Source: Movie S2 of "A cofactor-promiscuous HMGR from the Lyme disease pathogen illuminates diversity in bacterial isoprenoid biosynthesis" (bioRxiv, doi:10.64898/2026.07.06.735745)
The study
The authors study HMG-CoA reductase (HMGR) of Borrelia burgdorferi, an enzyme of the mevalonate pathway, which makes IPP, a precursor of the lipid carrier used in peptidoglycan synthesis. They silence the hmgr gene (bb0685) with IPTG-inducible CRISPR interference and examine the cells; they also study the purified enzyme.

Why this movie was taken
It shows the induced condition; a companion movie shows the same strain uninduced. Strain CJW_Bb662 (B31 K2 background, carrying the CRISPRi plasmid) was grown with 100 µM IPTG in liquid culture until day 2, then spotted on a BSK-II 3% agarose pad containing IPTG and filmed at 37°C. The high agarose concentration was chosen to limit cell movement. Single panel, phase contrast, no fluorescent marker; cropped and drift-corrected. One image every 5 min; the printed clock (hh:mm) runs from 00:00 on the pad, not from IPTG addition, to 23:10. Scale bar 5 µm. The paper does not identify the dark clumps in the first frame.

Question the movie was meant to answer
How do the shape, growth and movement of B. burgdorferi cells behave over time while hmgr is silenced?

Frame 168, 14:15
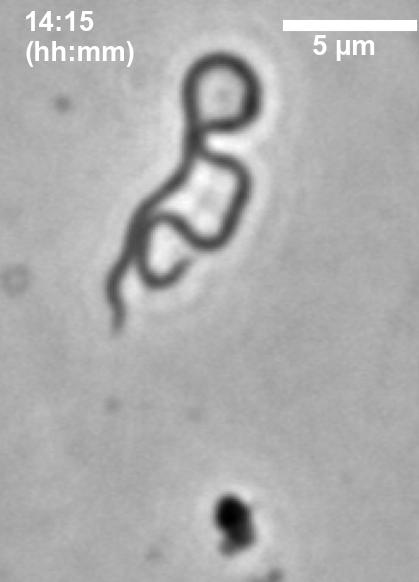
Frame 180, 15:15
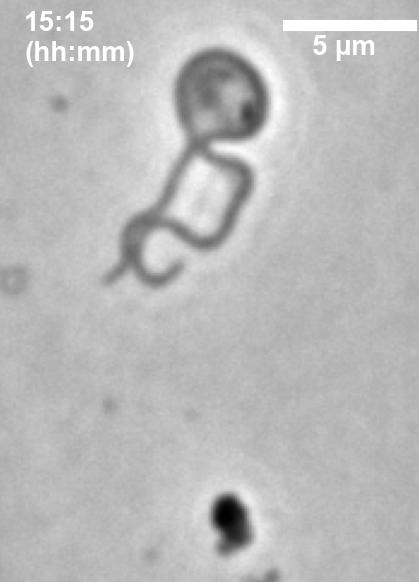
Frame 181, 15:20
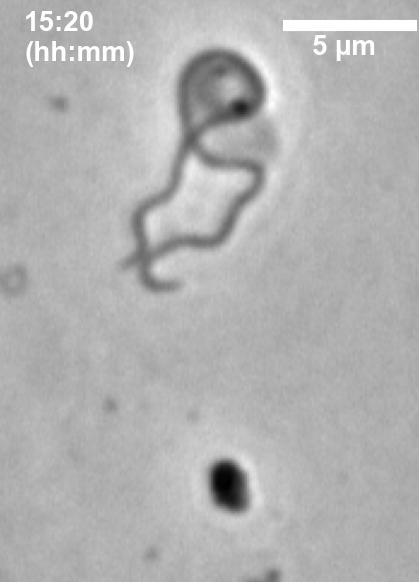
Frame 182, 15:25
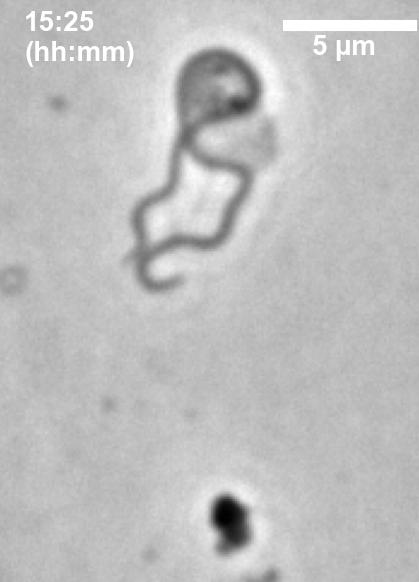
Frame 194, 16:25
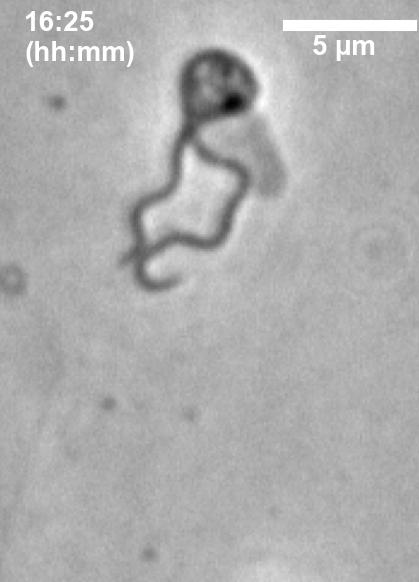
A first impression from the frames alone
Both arms lose density almost together when the loop collapses, leaving a continuous pale filament. Seen: between 14:55 and 15:00 the dark ring becomes a patchy sac. Both arms turn pale in the same interval and continue fading to 15:15, while nearby specks keep their contrast. The arms stay continuous and slender. Inference: one breach probably drained a shared cytoplasm, so the cell had probably not completed cytoplasmic division despite the split-like event at 00:25. The wall of the arms survived as a ghost, so failure was local to midcell. Loss of ion gradients or a near-simultaneous permeability change in two closed compartments could look the same.

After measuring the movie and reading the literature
Whole Lyme bacterium fades when its middle collapses
In the one filmed Lyme bacterium with its hmgr gene silenced, the swollen loop in the middle collapses and both thin arms fade within the same five minutes, staying behind as pale unbroken threads; this looks like the cell emptying, but whether the arms shared one interior was not tested.

The Lyme spirochaete is a long cylinder of cytoplasm and wall inside a loose outer membrane. In the single filmed cell with hmgr silenced, the middle swells and becomes a round loop from about 12:10, while two slender arms remain. Do the arms die with the middle, and does that show one shared interior? The second part cannot be tested here: there is no dye, no bleaching, and one image every five minutes.

The fade is real. Between 14:55 and 15:00 the dark ring becomes a patchy sac, and 5 of 5 measured arm stretches lose 24-29% of peak phase density, each falling below its range over the previous 20 frames. Two of two nearby specks hold their contrast. A truly blurred frame behaves differently: arms widen, keep about 85% of their integrated darkness and recover at once. Frames are individually contrast-stretched; that does not make the fade, but contributes to later re-darkening. Both arms remain traceable to 23:10. The left arm finally loses 58% against about 40% on the right, and narrows, so 'together' means within one interval.

Lysis of the whole cell is the best explanation. The earlier split is not supported: in 15 of 15 sampled frames to 02:05 the filament is unbroken at its apex, beside which an extra object appears. An undivided cell is therefore the natural starting point. Still, near-simultaneous failure of two compartments is not excluded, and published spirochaetes can be permeable in the arms yet intact at a coiled centre. One breach, its position, wall survival and hmgr silencing as the cause are inferences.

The collapse has a slower sequel. The sac shrinks by about a quarter at 15:00, refills by 15:15, then shrinks again as a pale lobe emerges at 15:20; whole-cell darkness falls by a third by 15:25, though the timing depends on threshold. I first read this as arm contents entering a closed outer sac. A corrected measurement went against that: sac darkness rises only 2%, within its normal variation. Staged failure is kept only as an untested possibility.

Movie S1, uninduced, has no comparable drop; no second induced movie exists. The paper reports blebbing and reduced mobility, and its stills show sacs and midcell spheres, without this time course. Midcell bulging after silencing wall genes in this species and bulge-then-lysis in E. coli are known. What remains is the measured timing in one cell: a modest new case of a known kind.

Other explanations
(1) Two closed compartments failing nearly together. For: 5-min sampling, unequal loss, and published B. burgdorferi cells with permeable arms but intact coiled centres (PMC5387694). Against: no visible gap. 0.25; not excluded.
(2) Ion or turgor loss without much protein loss. For: narrowing of the left arm, immediate drop. Against: continued decline over 25 min. 0.15 as main cause; untested.
(3) Defocus. Against: blurred-frame control and specks. Below 0.03.
(4) Display scaling. Real, explains the frame-194 jump, not the fade. Below 0.03.
(5) Staged failure, inner cylinder first and outer sac later. For: sac refills to its earlier size, then shrinks as a pale lobe appears at 15:20; whole-cell darkness falls late at 3 of 4 thresholds. Against: the transfer test failed (sac darkness only +2%), the sac shrank by about a quarter at the collapse itself, the fourth threshold shows immediate loss, and a ring falling flat would look the same. 0.2.

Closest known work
Nearest: PMC7851697 (passages read), CRISPRi of mreB or rodA in B. burgdorferi gives bulges mainly at midcell, the site of wall insertion. Same organism, tool and site; differs in gene, and the passages read contain no lysis time course. What is left as new: the timing, in one cell, of both arms fading with the collapse of the midcell loop.
PMC8372035 (passages read): E. coli under beta-lactam bulges, swells and lyses explosively, bulge lifetime about 3 min. Same sequence; differs in organism and in hours of swelling and slow residual fade here.
PMC4339653 (passages read): B. burgdorferi round bodies form by outer-membrane expansion and folding of the cylinder inside; resembles the loop, but with intact envelopes.
PMC5387694 (passages read): leaking and partly permeable B. burgdorferi; warns against assuming one compartment.
Abstract only: PMC13393453, PMC4876775.

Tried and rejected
Transfer of arm contents into the sac: suggested by a check, rejected by a check. Early sac measures: a check clipped at the top, a check clipped at the base and used a wrong scale bar (160 px, true 134). Defocus. Display scaling. Background noise as a gain measure: too variable. Gradient of loss along the arms: arms overlap and narrow, not secure. Comparing arm ends across 15:15-15:20: the crossing makes their identity ambiguous.

